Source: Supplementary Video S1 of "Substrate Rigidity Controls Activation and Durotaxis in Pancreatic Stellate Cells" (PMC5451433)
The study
The authors culture human primary pancreatic stellate cells on fibronectin-coated polyacrylamide gels of different stiffness and test whether stiffness alone affects their state and their movement.

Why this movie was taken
It is the example without FAK siRNA or blebbistatin; companion movies show those treatments. Culture-activated cells were seeded on a gel made of two adjoining parts, soft (1 kPa) and stiff (25 kPa), and filmed in the boundary region. The image is greyscale phase contrast with a 20x objective, in a single panel; no fluorescent marker is shown. An arrow strip below the image, present in the last frame but not the first, labels the left side stiff and the right side soft. The printed clock runs from 00:00 to 06:00 (6 h in total). The methods give one image every 15 min, but the file has 121 frames, so the true frame interval is unsure. No scale bar is visible in the frames supplied.

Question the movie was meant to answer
How does a stellate cell behave over time where soft and stiff gel meet, and does any movement have a preferred direction?

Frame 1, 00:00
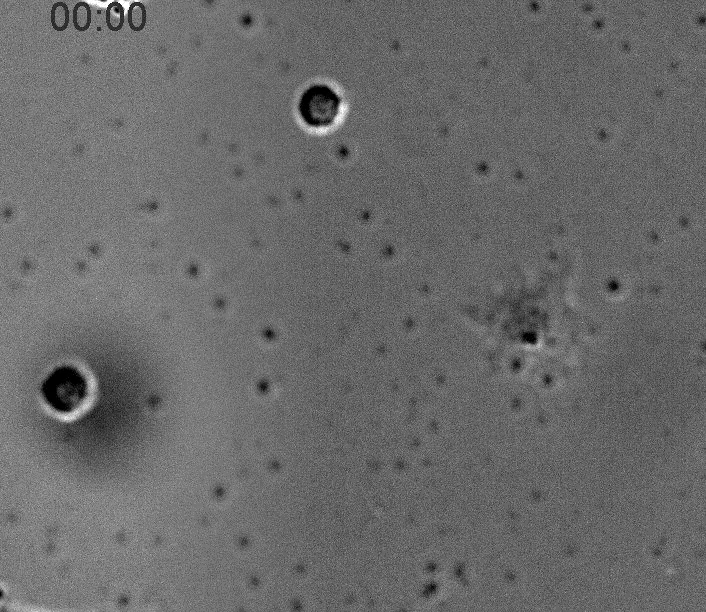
Pancreatic stellate cells are the fibroblast-like cells of the pancreatic stroma. Once activated, as in culture or in fibrotic tissue, they typically build contractile actomyosin fibres and secrete matrix. Here they can hold the fibronectin coating through integrins, whose adhesions connect to actin and signal through FAK. In other mesenchymal cells, myosin II pulls on these adhesions. Stiff gel resists the pull, so adhesions grow and protrusions hold, whereas soft gel yields and adhesions turn over sooner. A cell straddling the two could therefore compare resistance at its two ends and polarise. The movie asks whether this cell does so, with neither FAK nor myosin II deliberately blocked.

At the start, no cell in open view has a clear elongated, migrating shape. Two compact, strongly haloed bodies, one well into the stiff side and one nearer the middle, are probably rounded cells that are poorly spread or only loosely attached; a still image cannot say whether they are viable. On the soft side, a faint, granular patch with ragged edges may be a thinly spread cell, though debris or a gel irregularity is possible. The gel junction itself cannot be placed confidently, because the gradual shading could be uneven illumination. No direction of movement can be inferred yet.

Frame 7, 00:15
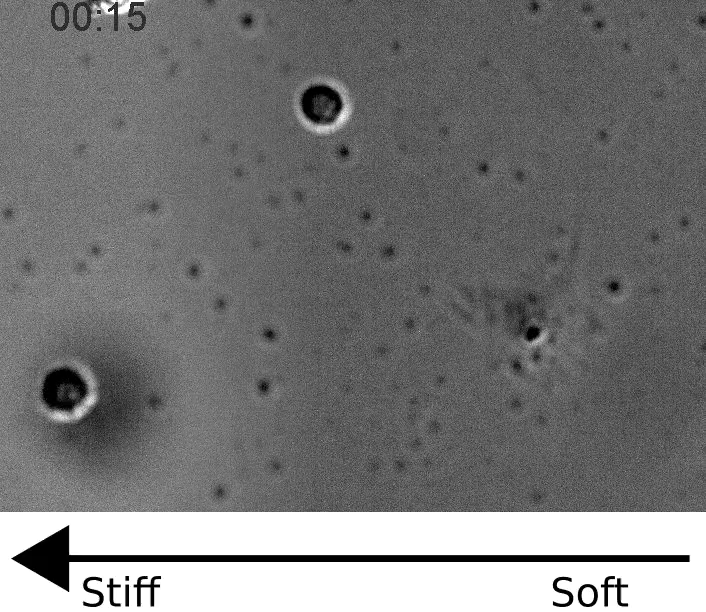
The faint patch on the soft side is probably a living, thinly spread stellate cell that is reshaping in place. This strengthens the cell reading over debris or a gel flaw. Its dense central spot has become more oval, fine streaks have appeared at its stiff-facing edge, and a thin line now runs from its opposite flank. A nearby granule seems to have moved toward the centre, while most surrounding specks kept their positions, so stage drift does not explain it.

The streaks could be ruffles or thin protrusions, actin bundles, or wrinkles in the compliant gel under myosin II traction. Inward granule movement would fit traction, actin retrograde flow or intracellular transport, which phase contrast cannot separate. The changes arrive in one step, as expected if images were 15 min apart, so their order is hidden.

The centre has barely moved, so directed migration is not established. The two rounded bodies neither spread nor travelled appreciably.

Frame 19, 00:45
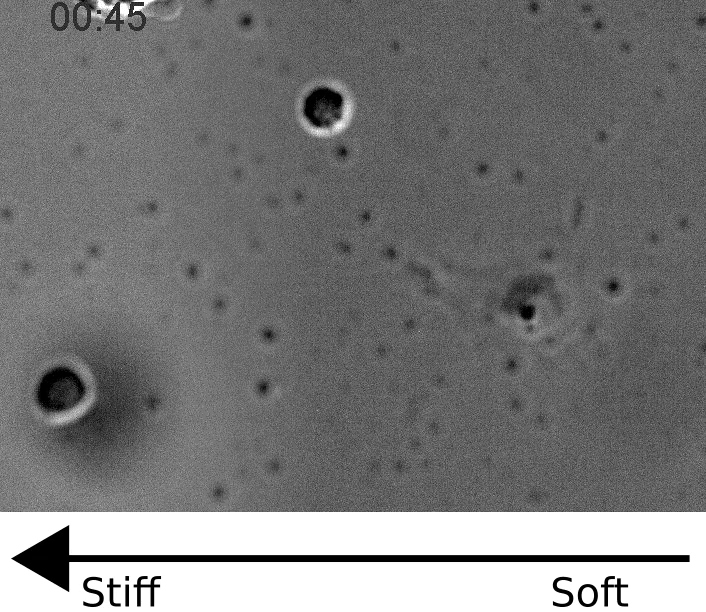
The stellate cell on the soft side is polarising: it now extends a long, thin protrusion obliquely toward the stiff side, which favours protrusive activity over gel wrinkles for the earlier streaks. By 00:30 these streaks had given way to a paired-edge process with a blunt tip, and by 00:45 its tip lies farther out. Actin polymerisation probably drives this extension, with integrin adhesions to fibronectin holding it. The central region, possibly around the nucleus, has gathered into a dark crescent, and its dense spot has shifted mainly across the stiffness axis, only slightly toward stiff. Myosin II contraction could produce both changes, but neither force nor adhesion is visible.

A second thin process persists on another flank, ending in a denser segment, so the cell is not probing in one direction only. Without a visible gel junction, contact with stiff gel remains unproven, and this is not yet durotaxis. The two rounded bodies remain unspread. The image changes only when the clock advances, supporting 15-min sampling.

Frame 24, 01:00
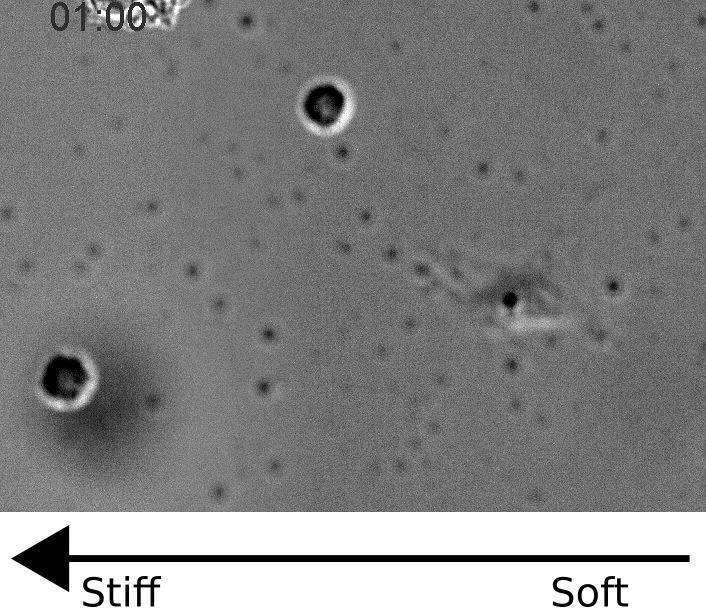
The stellate cell on the soft side is consolidating into an elongated shape along the oblique line of its leading process. Its stiff-facing protrusion looks denser and better defined, but its tip has hardly advanced, so the cell seems to be reinforcing this process rather than lengthening it. The side process with the denser segment is gone, probably retracted or detached, while faint strands remain on the soft-facing end. A bright, straight band now edges one flank, perhaps a thickened or contracted margin. Myosin II tension between two anchored ends could draw the cell into this form.

The dense central spot has moved toward stiff and somewhat across the axis, past stationary specks. This is the first clear shift toward stiff, but the spot may be a transported granule, so whole-cell migration remains unproven.

The rounded body on the stiff side has become lobed and moved mostly across the axis, slightly toward soft. That could be blebbing or loose attachment; it has not spread.

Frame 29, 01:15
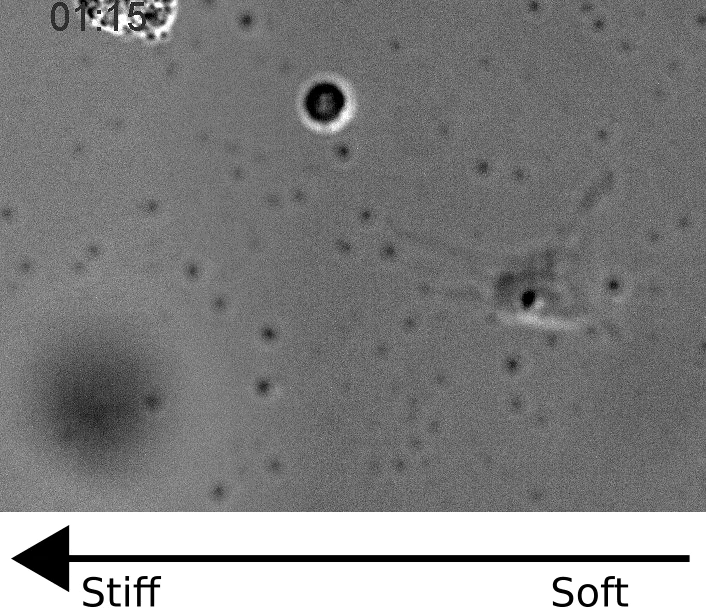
The stellate cell on the soft side is still exploring, with no committed front. Its dense oblique process has been replaced by two fainter, diverging lines toward stiff, the longer reaching at least as far as the old tip. They may edge a thin lamella or be separate processes or retraction fibres. A new thin process also points obliquely away from stiff. Local actin assembly with adhesion turnover could produce this remodelling, while myosin II tension may keep the angular body compact beside its persistent bright margin.

The dense spot has moved back toward soft, reversing much of its previous shift, so the earlier reading of a consolidating stiff-directed axis was premature. The cell extends toward both sides without clear net advance.

The rounded body on the stiff side has vanished in one step, leaving the diffuse shadow that was already there. Detachment is likely, supporting loose attachment; stiff gel alone did not make it spread. The other rounded body remains unspread.

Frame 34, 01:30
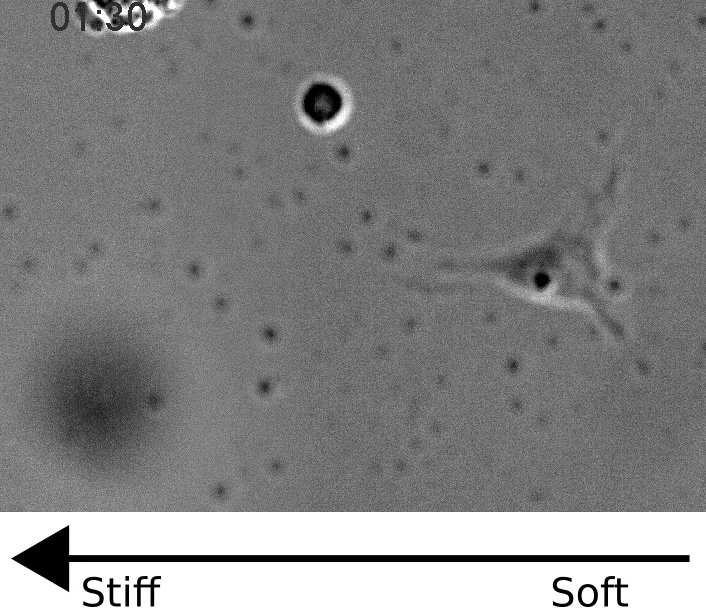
The stellate cell has pulled itself into a tense, multipolar shape. Its body is now dense, with a tapered process and a fainter parallel strand toward stiff, and two processes splaying from the soft-facing end. The margins curve inward between these arms, and the earlier straight bright flank has become one of those curved edges, which supports reading it as a cell margin under tension. In other adherent cells, such concave edges form when actomyosin pulls between discrete adhesions; that probably applies here, though neither force nor adhesion is visible. The body's stronger contrast suggests thickening, since nearby specks have not sharpened similarly.

The shape is now asymmetric, but the cell has not advanced: the stiff-facing tips reach no farther than before, the longer oblique line is gone, and the dense spot moved across the axis and, somewhat less, toward soft. The two soft-facing arms may be anchors holding the cell back, or competing fronts. The remaining rounded body in open view is still unspread.

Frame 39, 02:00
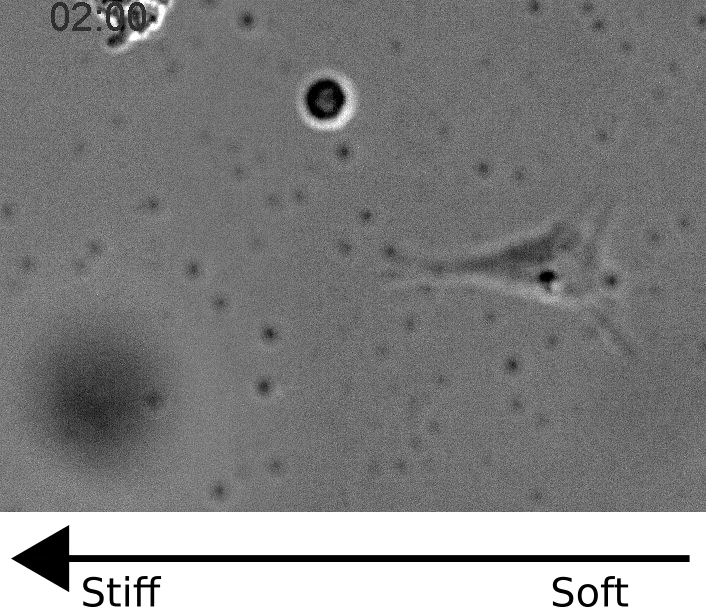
The stellate cell is building a dominant front toward the stiff side, and its soft-facing end is beginning to look like a rear. The stiff-facing process lengthened by 01:45 and again by 02:00, when it forks near its tip, suggesting that actin-driven extension is outpacing retraction there. The soft-facing arms first stretched and sharpened; then the more prominent one shortened and faded, leaving faint strands, while the other persists as a thin line. Adhesion release under myosin II tension, leaving retraction fibres, is probable, favouring trailing anchors over competing fronts.

The gel itself now probably yields at this rear: a speck against the concave soft-facing margin has been displaced slightly, partly toward stiff, as the cell stretched, while distant specks stayed put. A granule beside the leading process apparently moved toward the cell body by 01:45, much farther, and is no longer distinct at 02:00, while its nearest neighbour stayed put. Retrograde actin flow could have carried it on the cell surface; gel deformation would more likely have moved both.

The dense spot shifted slightly toward soft, so this is polarisation and elongation, not yet whole-cell migration. The rounded body remains unspread.

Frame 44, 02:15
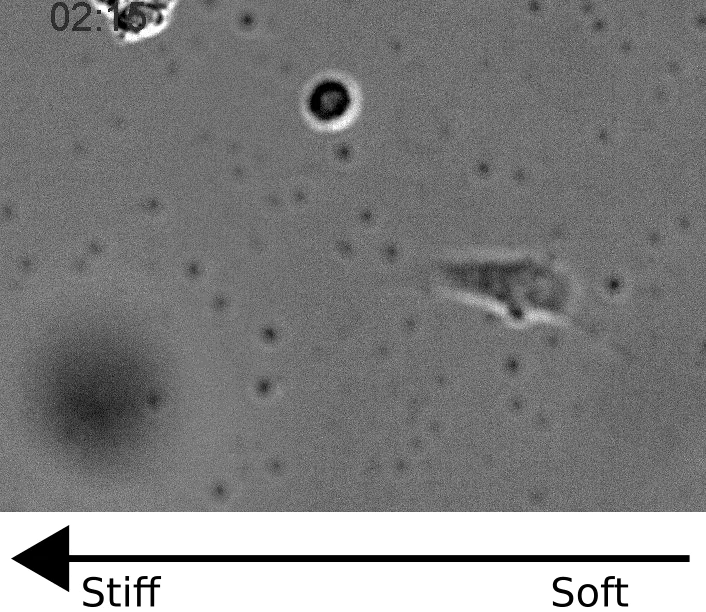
The stellate cell has released at both ends and contracted into a compact wedge, so the dominant front described at 02:00 was not stably anchored. The forked stiff-facing process is gone, leaving a broader, blunter end well short of its old tip. Both soft-facing arms have also been withdrawn, apart from a faint line that is probably a retraction fibre. Myosin II tension exceeding adhesion strength on compliant gel could cause this collapse. The speck displaced beside the rear margin during the stretch has sprung back to about its original place while others stayed put, as expected if the gel recoiled elastically when local traction fell.

The rear margin and dense spot moved toward stiff, but the spot also moved as far across the axis. Because the front retreated too, this is mostly shortening, with at most a small body displacement. A faint oval in the soft-facing end may be the nucleus; the dense spot lies outside it, favouring a granule or inclusion. The rounded body remains unspread.

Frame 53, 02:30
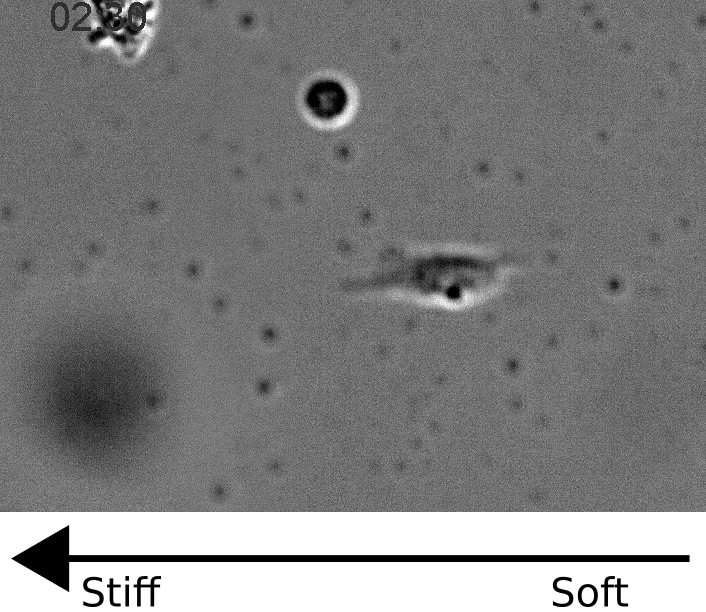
The stellate cell is now migrating: front, body and rear have all advanced toward the stiff side in one 15-min step, past specks that stayed put. The body moved by roughly half its previous length, and a new tapered process reaches well ahead. The dense spot travelled with it, consistent with an inclusion carried by the cell. The contraction at 02:15 therefore looks less like a failed attempt than preparation for this advance.

Actin-driven protrusion, new adhesion in front, myosin II pulling on the body and release of soft-facing adhesions would explain this, but their order is hidden. The broad rear has narrowed to a thin tail, and the old trailing fibre is gone, fitting rear detachment. The darker, more haloed body has probably thickened as it gathered.

A small lobe beside the main process touches a speck, so the front is still branched. One step cannot separate durotaxis from persistent random movement, and the gel junction remains unseen. The rounded body is still unspread.

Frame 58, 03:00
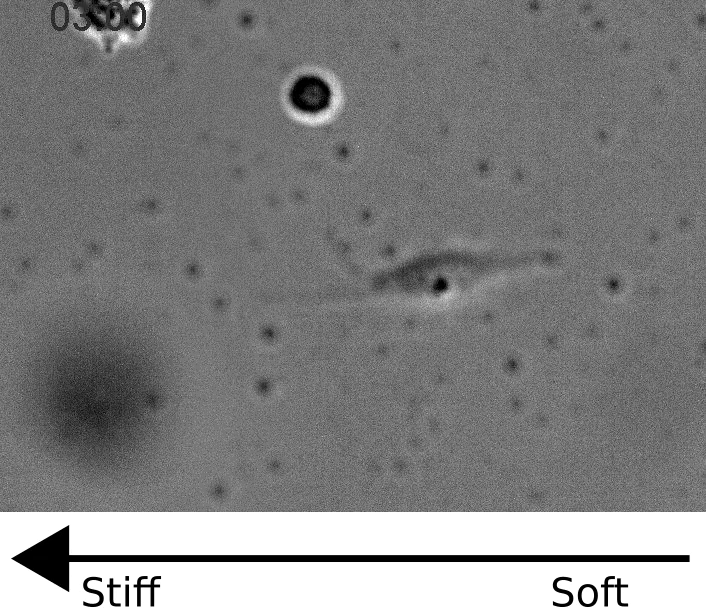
The stellate cell has stopped advancing as a unit and is stretching between two ends. By 02:45 its body had flattened, losing much of its halo while specks stayed sharp, and the dense spot and stiff-facing tip had moved farther toward stiff. By 03:00 the spot slipped back slightly, though it remains ahead of its 02:30 position.

The dense front process then shortened, but a faint line now reaches well beyond its old tip, and another diverges from it. They may edge a thin, newly spread lamella. The side lobe has withdrawn from its speck. The soft-facing tail has lengthened to reach a speck farther back, so either the rear has re-extended and attached, or a faint retained fibre has thickened. Rear release at 02:30 was therefore not lasting commitment. Myosin II tension between both ends probably draws the cell into this spindle.

The rounded body also shifted toward stiff without spreading. Loose attachment and passive drift could explain this, so displacement toward stiff alone does not prove durotaxis.

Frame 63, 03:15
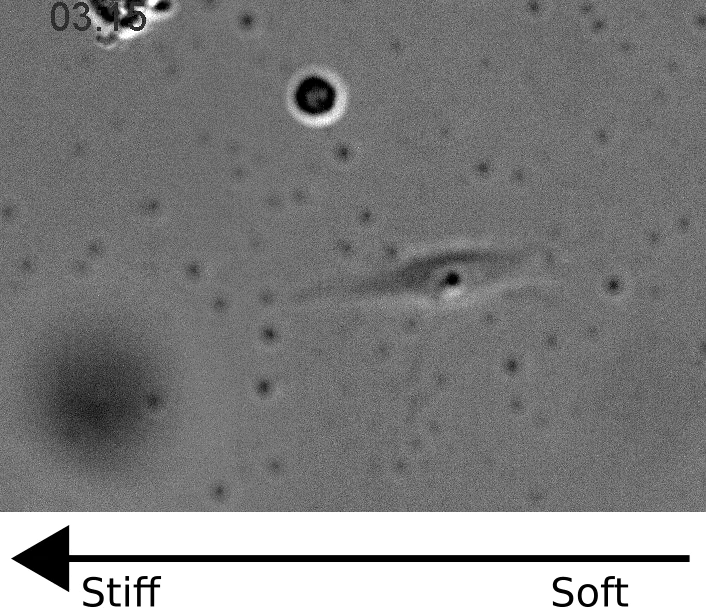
The stellate cell is settling on one front while its body recoils away from it. The faint stiff-facing line seen at 03:00 is now a broad, tapering process continuous with the body, though its visible tip falls short of that line's end by roughly the width of the rounded body. The line was therefore probably the edge of a thin extension that has since thickened near the cell. A new dense dot lies just ahead of the tip, on the line's old course; it could be the far end of that extension or a particle. The competing diverging line and the old blunt front are gone, as expected if protrusions that fail to hold are withdrawn while one is reinforced by actin and adhesion.

The densest part of the body and the dense spot both slipped toward soft, well beyond the slight shift of the specks, so this step gives no net advance. The soft-facing tail has lost density near its speck and flared into two faint margins, suggesting that the rear is respreading rather than letting go. A fine oblique line has also appeared off one flank, perhaps a side process or fibre. Myosin II tension shared between both ends could pull the body back.

The rounded body also moved back toward soft, supporting passive drift.

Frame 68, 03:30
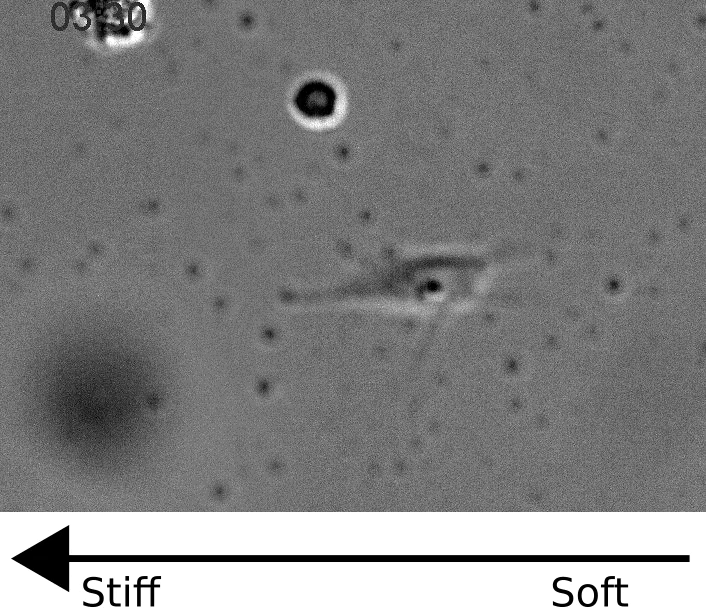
The stellate cell is contracting against a front that now holds, drawing its body and rear toward the stiff side. The stiff-facing process has become thin and dense and ends in a knob almost where its faint tip was. The dense dot that had appeared just ahead of that tip is gone from its place, so the knob may be that dot drawn back a short way toward the cell, either as the end of the cell's own thin extension or as a captured loose particle. The established specks nearby stayed put, which argues against broad gel deformation.

The dense spot has moved toward stiff and somewhat across the axis, while the broad soft-facing flare has collapsed to a blunt, bright-edged rear with faint strands behind it, probably retraction fibres. The respreading rear inferred at 03:15 was therefore short-lived. Myosin II pulling while rear adhesions release would fit.

The fine oblique line that lay clear of the flank at 03:15 now joins the cell margin, perhaps as a side process or another retraction fibre. The tip has hardly advanced, so this is rear catch-up rather than new front extension. The rounded body remains unspread.

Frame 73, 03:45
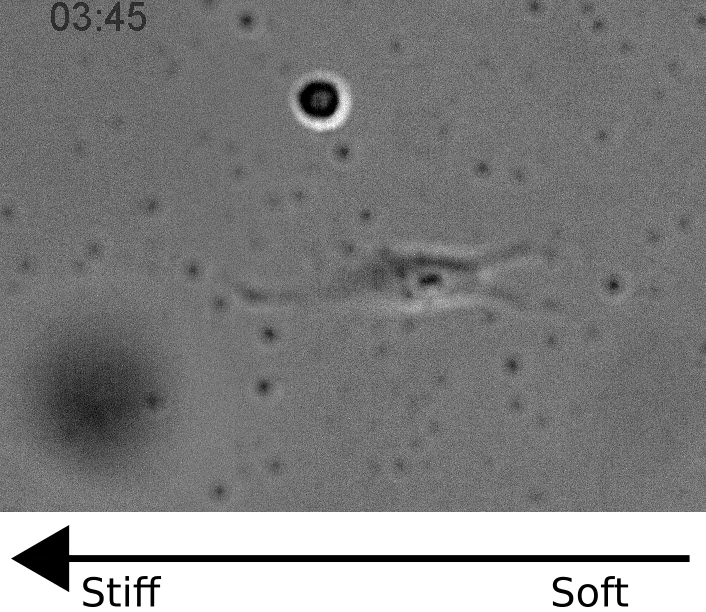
The stellate cell is stretching at both ends again. Its stiff-facing process has advanced clearly beyond its 03:30 tip, ending in a denser segment with a fine line ahead, past specks that stayed put. Actin assembly probably drives this extension, and the thinner, fainter shaft suggests a process drawn out under tension. The knob is no longer at its old position, and the denser segment may be the same structure carried outward, which favours the cell's own tip over a captured particle being pulled in.

At the soft-facing end, the faint strands have become two splayed arms with a concave rear margin between them. They could be retraction fibres pulled taut or renewed rear attachments. The oblique flank line has gone, and the less dense body has probably flattened. The dense spot is elongated but scarcely nearer stiff, so the front advanced without the body following. Rear catch-up has stalled.

A bright, irregular body at the field edge vanished in one step, through detachment or drift out of view; the rounded body remains unspread.

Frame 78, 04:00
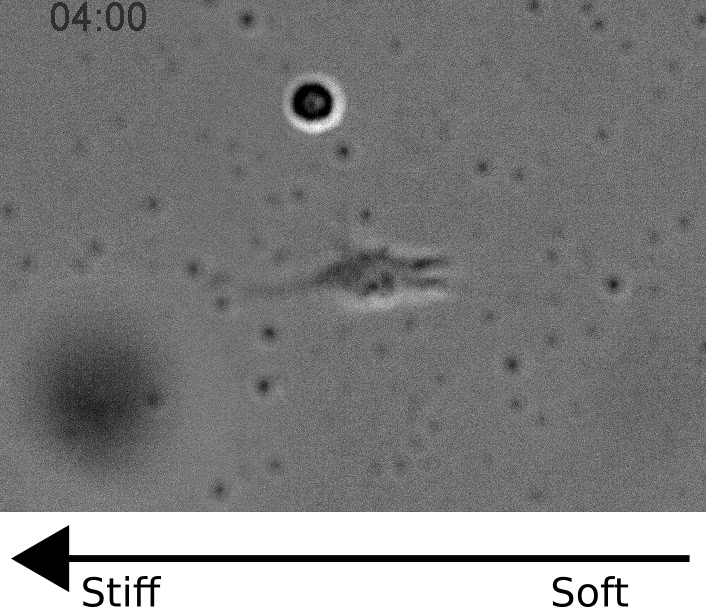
The stellate cell has released its soft-facing anchors and pulled its body forward along a front that largely stayed in place. The two splayed rear arms shrank to short, nearly parallel prongs. A speck at the tip of one former arm stayed put, so the cell let go there without dragging it. The body gathered beyond its old position and the dense spot, now apparently split into two granules, travelled clearly toward stiff. The stiff-facing process is fainter and its tip hardly advanced, so this is mainly rear catch-up.

Stretching followed by rear collapse resembles the 02:00–02:30 advance. The stall at 03:45 was therefore brief, and tension probably built up until myosin II pull exceeded rear adhesion while the front held. In other mesenchymal cells, adhesions on stiffer substrate better withstand such pulling; that could bias each cycle here, but without a visible junction it remains a guess. The rounded body also shifted slightly toward stiff while still unspread, again fitting passive drift.

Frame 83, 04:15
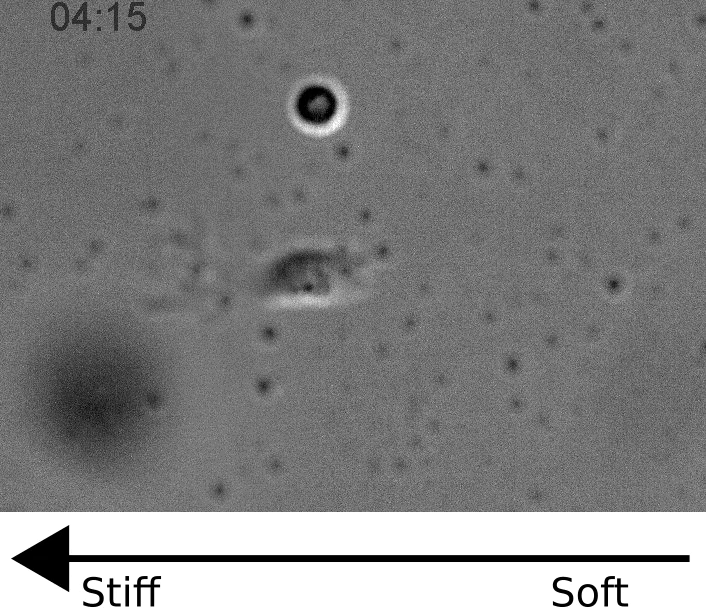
The stellate cell has made its second whole-cell advance toward the stiff side, and it is larger and more complete than the one at 02:30. Body, dense spot and rear all moved forward by nearly half the former body length. The two prongs have collapsed into a short, faint tail, and specks the cell had covered now lie exposed behind it, so the rear adhesions have let go.

The narrow front process has given way to faint, textured patches well ahead of the body, probably a thin, broad lamella. A shift from one spike to a fan would fit branched actin assembly supported by more adhesions, and could mean firmer gel underneath, though the junction is still unseen. Two specks in this zone moved slightly toward the cell while others stayed put, which fits traction on the gel or rearward carriage by actin flow.

The recurrence of stretch, rear release and advance strengthens directional persistence, but one cell cannot prove durotaxis. The rounded body drifted slightly toward soft, still unspread.

